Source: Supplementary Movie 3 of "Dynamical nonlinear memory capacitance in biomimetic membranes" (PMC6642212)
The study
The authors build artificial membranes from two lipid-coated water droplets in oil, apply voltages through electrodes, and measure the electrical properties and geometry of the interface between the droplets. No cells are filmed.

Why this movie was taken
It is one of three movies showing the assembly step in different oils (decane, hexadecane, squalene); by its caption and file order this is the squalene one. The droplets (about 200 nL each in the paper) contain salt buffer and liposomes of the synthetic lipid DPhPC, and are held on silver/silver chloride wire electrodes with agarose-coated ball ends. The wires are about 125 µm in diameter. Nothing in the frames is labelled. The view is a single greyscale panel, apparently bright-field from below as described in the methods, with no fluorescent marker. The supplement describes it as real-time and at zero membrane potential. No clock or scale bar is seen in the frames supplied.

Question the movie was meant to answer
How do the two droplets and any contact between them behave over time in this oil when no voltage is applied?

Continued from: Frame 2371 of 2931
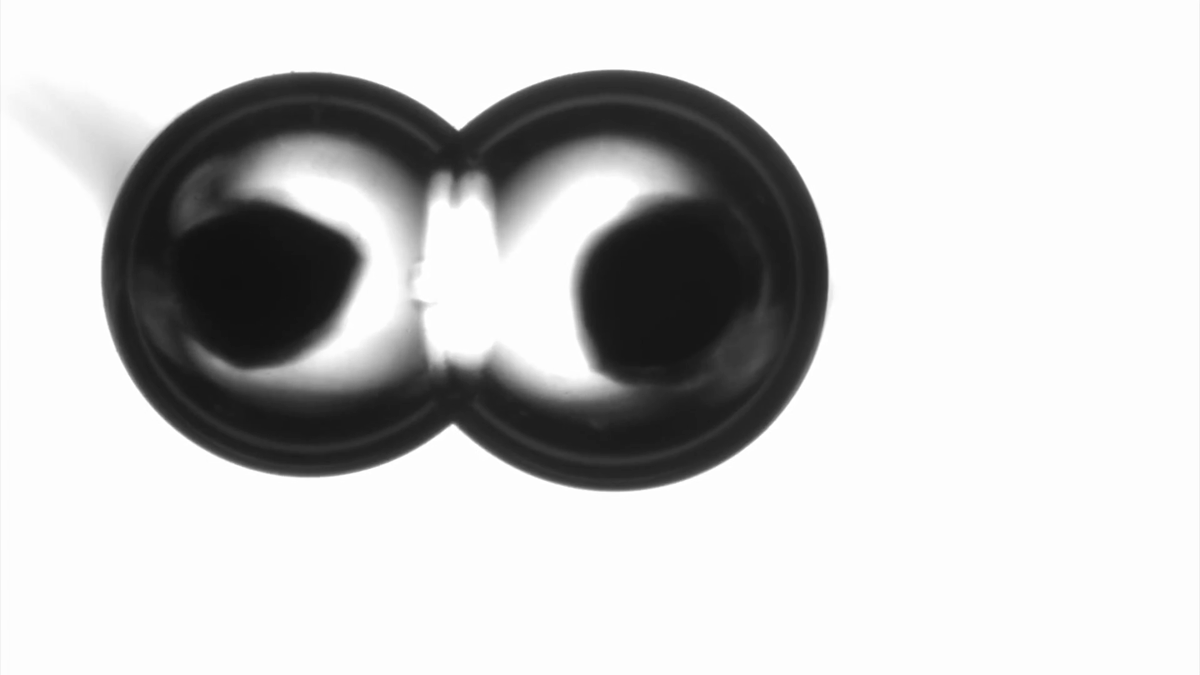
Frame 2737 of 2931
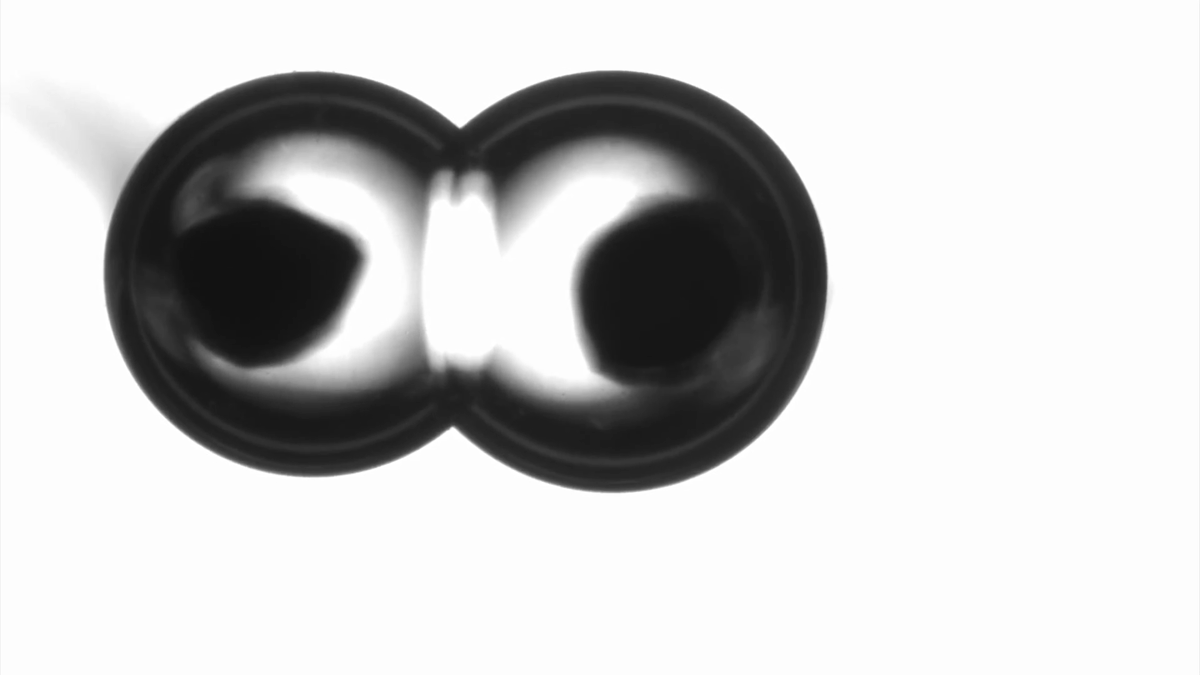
The bilayer is still zipping slowly and has not settled. The notches at its rim spread by almost another 2%, to roughly 72% of a droplet width, or nearly 4% more area for a circular contact, and the far ends of the droplets draw in slightly while the electrodes stay essentially in place. This gain is about four-fifths of the last one and well above measurement scatter, so the membrane is slowing without reaching a plateau. Each monolayer's angle to the membrane stays at about 45–46°, which puts the bilayer's cost nearer 30% below that of two monolayers. Slow squalene drainage at the rim or gradual lipid adsorption could sustain this creep.

The small body shrinks to a sliver at the edge of the bright window and disappears within the first third of the interval. Saturation may simply hide it, or it may have joined the interface if it was oil. The membrane shows no abrupt response, and the sharp notches show that the droplets remain unfused without voltage.

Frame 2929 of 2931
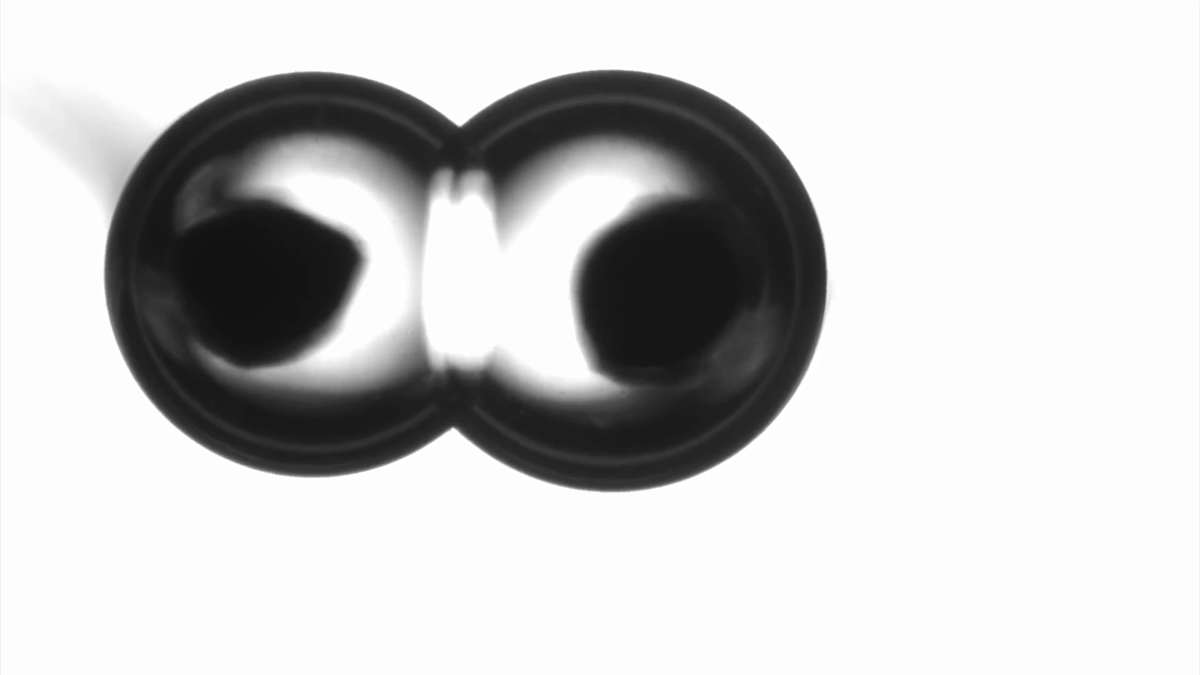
The bilayer is still creeping outward at the end, so adhesion and tension have not quite come into balance. Its rim spreads by about 0.7%, small but several times the measurement scatter, to between 72 and 73% of a droplet width, and the droplets' far ends draw in slightly while the electrodes keep their places. Allowing for the shorter interval, this is about three-quarters of the previous rate. If the slowing continued in the same way, the contact would probably widen by roughly another 5%. The monolayer angles stay near 45°, within the uncertainty of the outlines.

The sharp notches persist to the end, so the two water compartments remain separate. The small body does not reappear, which leaves its fate open.

Overall, the manipulator supplied the contact, squalene drainage probably set the delay, and adhesion then enlarged the membrane without voltage. An angle this wide fits the strong adhesion expected because squalene is largely excluded from between the tails (PMC11155247), but only capacitance could show how thin the membrane is.

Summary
Two lipid-coated droplets form a model membrane when their monolayers meet, oil drains, and the tails pair into a bilayer; adhesion then enlarges it until the tensions balance. Times are frame numbers, because no frame rate was supplied.

The droplets started apart (frame 1). The manipulator brought the right-hand one in, and resistance from squalene flattened both facing surfaces before contact (frames 49–67). The outlines met by about frame 130 without visibly adhering. After a pause, probably film drainage, zipping began at about frame 590. The contact reached nearly half a droplet width by frame 721, nearly three-fifths by 907, about two-thirds by 1273 and just under 70% by 2005. It ended between 72 and 73% (frame 2929), still growing slowly. The droplets slid inward around stationary electrodes, so adhesion rather than pushing drove the growth. Each monolayer's angle to the membrane opened to about 45° (42–47° depending on how the outlines are read), implying that the bilayer costs roughly a quarter to a third less energy than two monolayers. The droplets never fused.

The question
The movie answers most of it. It clearly shows that droplets in squalene, reported to be at zero voltage, first press together without spreading (to about frame 590), then adhere over a widening contact (frames 721–1273), slow down (frames 1273–2929), and remain two compartments to the end. Voltage is therefore not needed for strong adhesion.

The companion movies show that the oil matters. In hexadecane the contact levels off at about 41% of a droplet width, and in decane the outlines barely meet by the end. This order fits other work, in which squalene is largely excluded from the bilayer and smaller alkanes give far weaker adhesion (PMC11155247).

Two things stay open. The bilayer itself is inferred from the contact angle and lack of fusion; its thickness and sealing need capacitance and conductance. The final contact size is unknown, because growth had slowed but not stopped when the movie ended.

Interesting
Adhesion waited after contact, then spread from one facing zone. Film drainage or slow monolayer packing could set this delay. I am confident of the delay, unsure of the cause. Varying lipid incubation time and oil viscosity separately, with capacitance recording, would separate them.

The angle crept from about 35° (frame 907) to 45° and was still opening, whereas the hexadecane contact levelled off. The slow step may be oil leaving the rim or lipid still lowering monolayer tension. The trend is clear, the mechanism uncertain. Pendant-drop tension measured over the same period would tell: falling tension favours adsorption.

The small body was probably already beside the left electrode in frame 1, so it likely predates the membrane. It stayed near the electrode while zipping first pulled the droplet inward, came clear of the tip around frame 900, and from about frame 1050 drifted toward the contact faster than its droplet. Droplet sliding therefore does not explain all of its motion. Internal flow or buoyancy could carry it, though refraction through the curved surface distorts its apparent position. I am moderately sure it is one object. Tracer beads and a side view would test this.

